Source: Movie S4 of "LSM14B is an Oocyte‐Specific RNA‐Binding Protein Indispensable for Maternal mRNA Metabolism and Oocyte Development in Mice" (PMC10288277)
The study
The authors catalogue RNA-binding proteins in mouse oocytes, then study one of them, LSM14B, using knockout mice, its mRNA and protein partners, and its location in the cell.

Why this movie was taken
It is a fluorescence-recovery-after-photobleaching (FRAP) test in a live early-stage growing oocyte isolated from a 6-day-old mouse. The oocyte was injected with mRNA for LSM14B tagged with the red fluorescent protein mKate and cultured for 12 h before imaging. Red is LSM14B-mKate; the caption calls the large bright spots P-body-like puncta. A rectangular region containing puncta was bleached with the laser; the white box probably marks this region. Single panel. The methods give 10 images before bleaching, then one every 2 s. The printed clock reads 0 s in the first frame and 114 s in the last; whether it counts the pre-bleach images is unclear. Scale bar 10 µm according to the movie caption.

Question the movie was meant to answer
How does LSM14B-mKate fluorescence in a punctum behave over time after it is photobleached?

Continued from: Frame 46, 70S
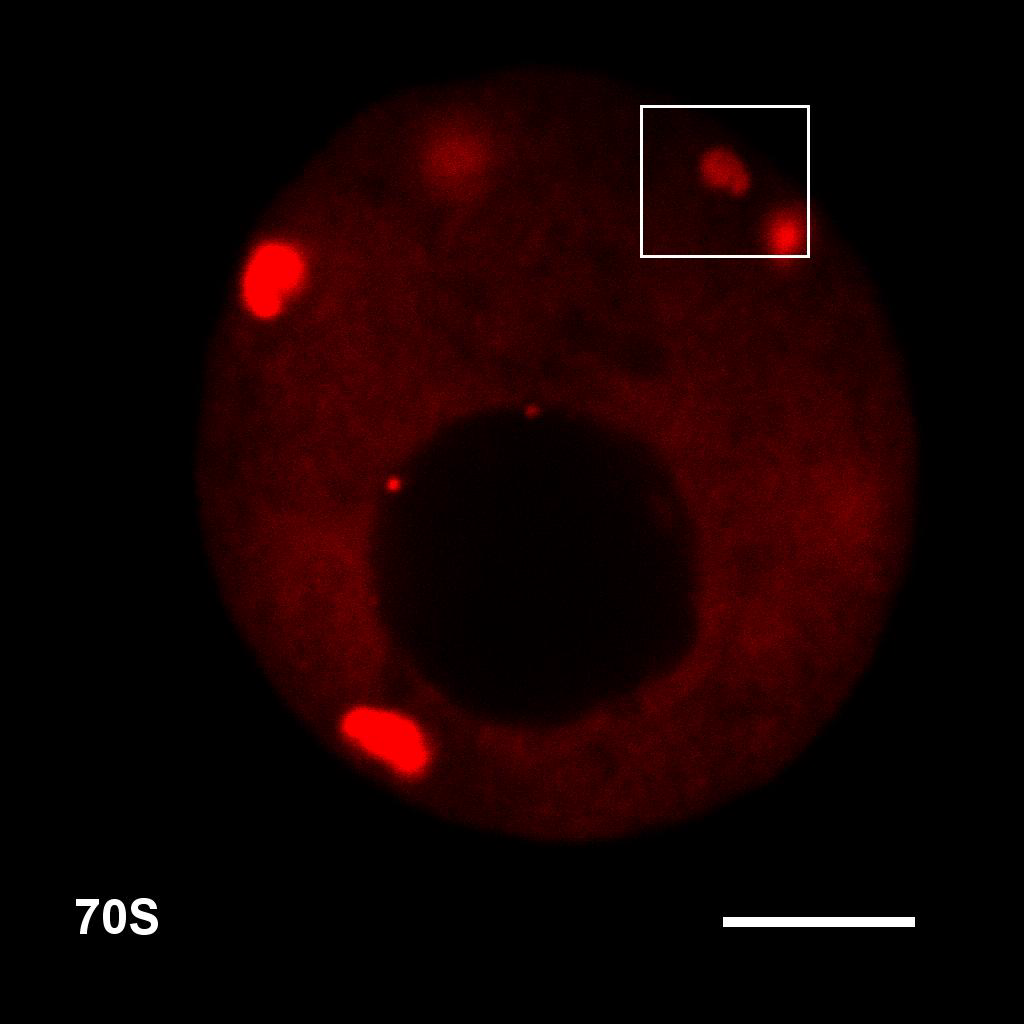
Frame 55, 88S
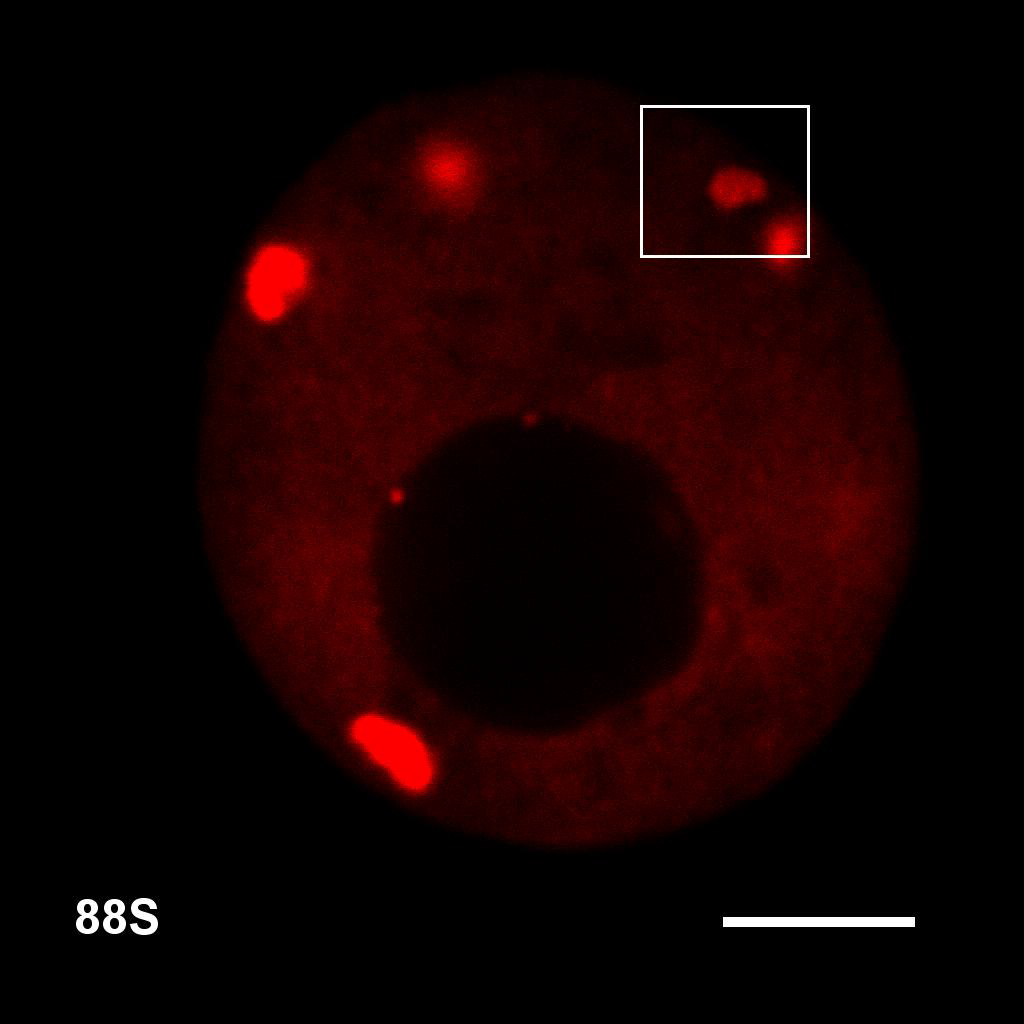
The bleached punctum's uptake of LSM14B-mKate slows over these 18 s to about a third of its former rate: it gains some 7%, nearly all in the first half, while the cytoplasm hardly changes. This could be the approach to a plateau, with the remaining LSM14B held by RNA and partner proteins, but it coincides with a turn of the body that may expose a different section of it. The blurred cortical body outside the box brightens much more, almost certainly by approaching focus, so small changes in the punctum over this interval are hard to assign.

The punctum behaves as one cohesive body: it gradually turns by roughly 40° in the image and moves about 1 µm, coming closer to the body at the box edge without touching it. Its two lobes stay joined, and the one that looked smaller is prominent again, supporting tilt over remodelling. The oocyte and nucleus shift by only about 0.5 µm, and one cortical body across the nucleus turns by about 12° in the opposite sense, so whole-cell rotation in the plane does not explain this. Local cytoplasmic motion may be turning the body, or the oocyte may be rolling.

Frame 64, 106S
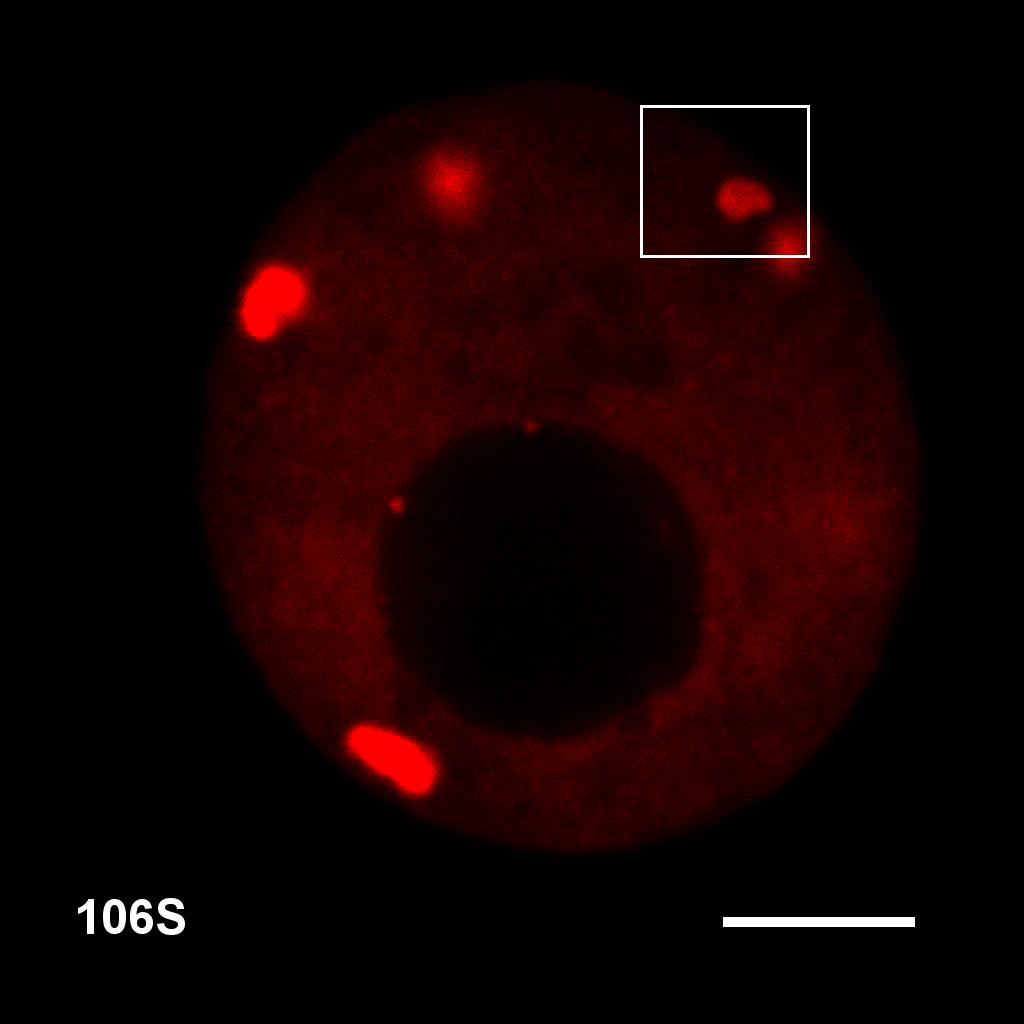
The bleached punctum takes up LSM14B-mKate again after the preceding pause: over these 18 s it brightens by about 10%, keeping its notched, two-lobed form and its size, though it stays below the saturated bodies. The cytoplasm hardly changes and remains dimmer on the bleached side, so the gain is not a general brightening of the cell. By 106 s recovery is therefore partial but still continuing, about five times the just-bleached brightness. That fits slow exchange with a body in which RNA and partner proteins retain LSM14B; a permanently immobile fraction is possible but not shown.

The body at the box edge fades without breaking up, supporting the earlier view that its brightening came from focus. The other blurred cortical body brightens and then fades, so it behaves likewise.

Most puncta, the nucleus and its foci shift the same way by roughly 0.5 µm, but one unbleached cortical body moves about 1 µm. That body and the one across the nucleus tilt slightly in opposite senses, which simple in-plane rotation cannot produce; rolling or local cytoplasmic movement could. None of the bodies fuses.

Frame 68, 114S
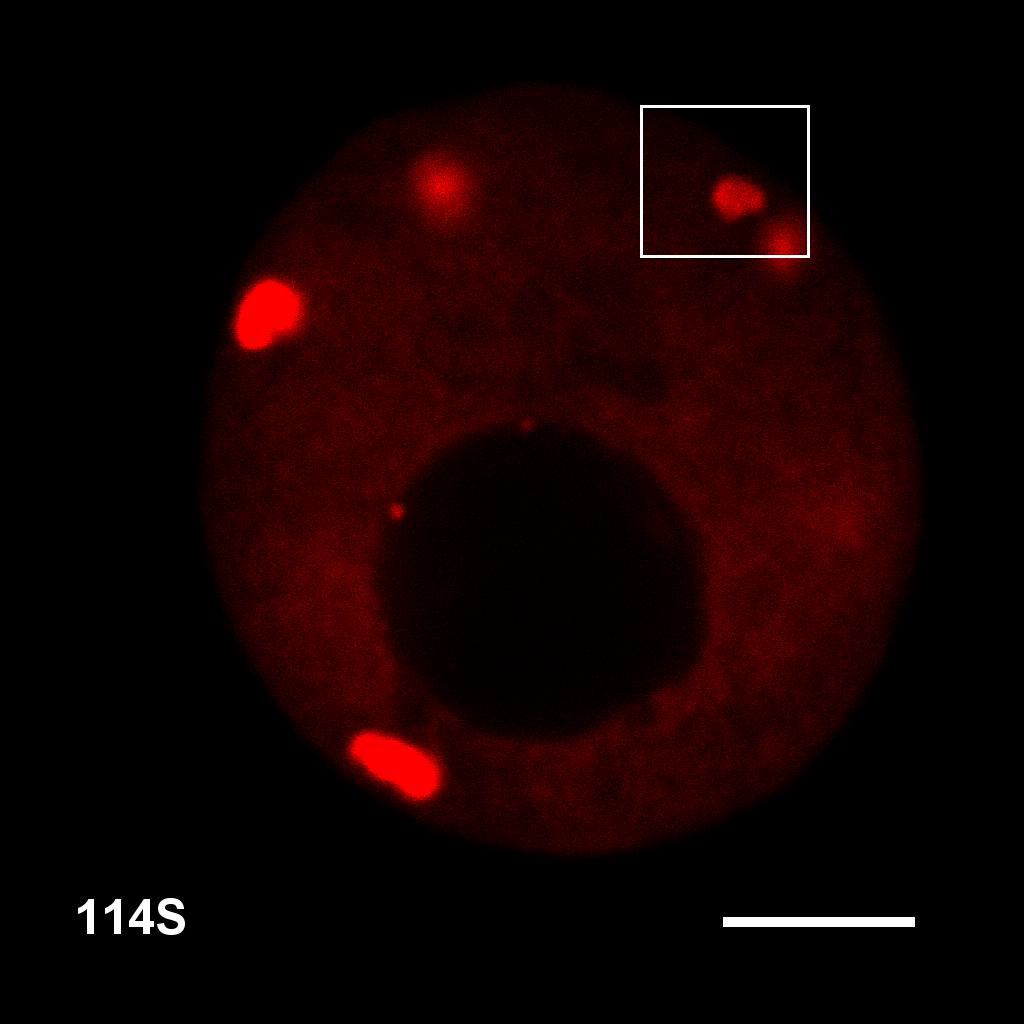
In these last 8 s the bleached punctum is still gaining LSM14B-mKate: it brightens by about another 9%, rising at almost every image while its size stays the same and the rest of the cytoplasm does not brighten. It ends at about five times its just-bleached brightness yet below the saturated bodies. Over almost 2 min, then, LSM14B re-entered slowly and without reaching a plateau, so the movie gives no mobile fraction; slow exchange over minutes and a partly retained pool both remain possible. A slight change of focus could add to this last rise. Imaging itself probably bleaches some molecules as others enter, and saturation would hide that loss in the reference bodies. Because essentially the whole body was bleached, the test reports exchange with cytoplasm, not mixing inside the punctum, so it cannot by itself call the body solid or liquid.

The oocyte again turns nearly as a unit, by about 2-3°. Cortical bodies and both perinuclear foci follow the same circular sense, supporting a nucleus that turns with the cell here. No puncta fuse or disperse.

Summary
This growing oocyte divides LSM14B-mKate between dilute cytoplasm and a few large, mostly cortical puncta, plus small foci at the nuclear edge, while its nucleus nearly excludes the protein. From other work, LSM14B associates with DDX6 and helps repress stored mRNAs in mouse oocytes (PMC11579420, PMC10425512), so the puncta probably hold stored mRNA. Before bleaching (clock 0 s), the distribution is steady apart from slight dimming. Bleaching, still at clock 0 s, darkens one cortical punctum and surrounding cytoplasm, but the body's faint outline survives. Unbleached LSM14B then spreads into the dark cytoplasm, which levels off at about half its former brightness by roughly 50 s. The punctum brightens almost linearly to about 70 s, pauses while it turns (about 78-92 s), then rises again to the last frame, reaching about five times its just-bleached brightness. It stays dimmer than the saturated unbleached bodies. Throughout, the oocyte turns and drifts, and no large bodies visibly fuse or disperse. LSM14B therefore exchanges slowly between punctum and cytoplasm, probably because RNA and partner proteins retain it.

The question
After bleaching, LSM14B-mKate in the punctum recovers slowly, incompletely and without a clear plateau within 114 s. On the displayed scale, where unbleached bodies are clipped at 255, it goes from about 33 just after bleaching to 57 at 16 s, 85 at 34 s, 112 at 52 s, 135 at 70 s, 144 at 88 s, 158 at 106 s and 173 at 114 s. A single-exponential fit gives a time constant near 100 s, as long as the movie itself, so neither mobile fraction nor half-time is fixed. Saturation hides the starting level, so recovery is at most about two thirds and probably much less. Local cytoplasm regained only about half its level, imaging itself probably bleaches more, and rolling changes focus. The paper's HEK293 movie shows a similarly gradual, partial recovery of a smaller punctum. Because the whole body was bleached, mixing inside it was not tested, so liquid and gel-like states cannot be separated.

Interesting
1. The perinuclear foci dim over the movie, although they were not targeted; the upper one loses more than half its brightness, far more than the cytoplasm around the cell. The dimming begins before the bleach, so dilution of the cytoplasmic pool cannot be the whole cause; focus drift and imaging bleaching are likelier. Confidence in a biological cause is low. Bleaching one focus while imaging in 3D, with RNA and nuclear-pore labels, would test exchange and location.

2. Cytoplasmic LSM14B spreads slowly, at roughly 0.5 µm²/s, and the cytoplasm near the bleached punctum remains dim at 114 s. Binding to large mRNA complexes could slow it. Slow spread is moderately certain, the cause is not. Fluorescence correlation spectroscopy could compare mKate alone, LSM14B and an RNA-binding mutant.

3. Several large bodies keep lobed outlines without rounding up, and the bleached one turns by roughly 40° between 70 and 88 s while a body across the nucleus turns slightly the other way. They may be viscous or gel-like, or touching smaller bodies. Persistence of the lobes is fairly certain, their material state is not. Half-bleaching a body, longer 3D imaging and endogenous-level tagging would help.

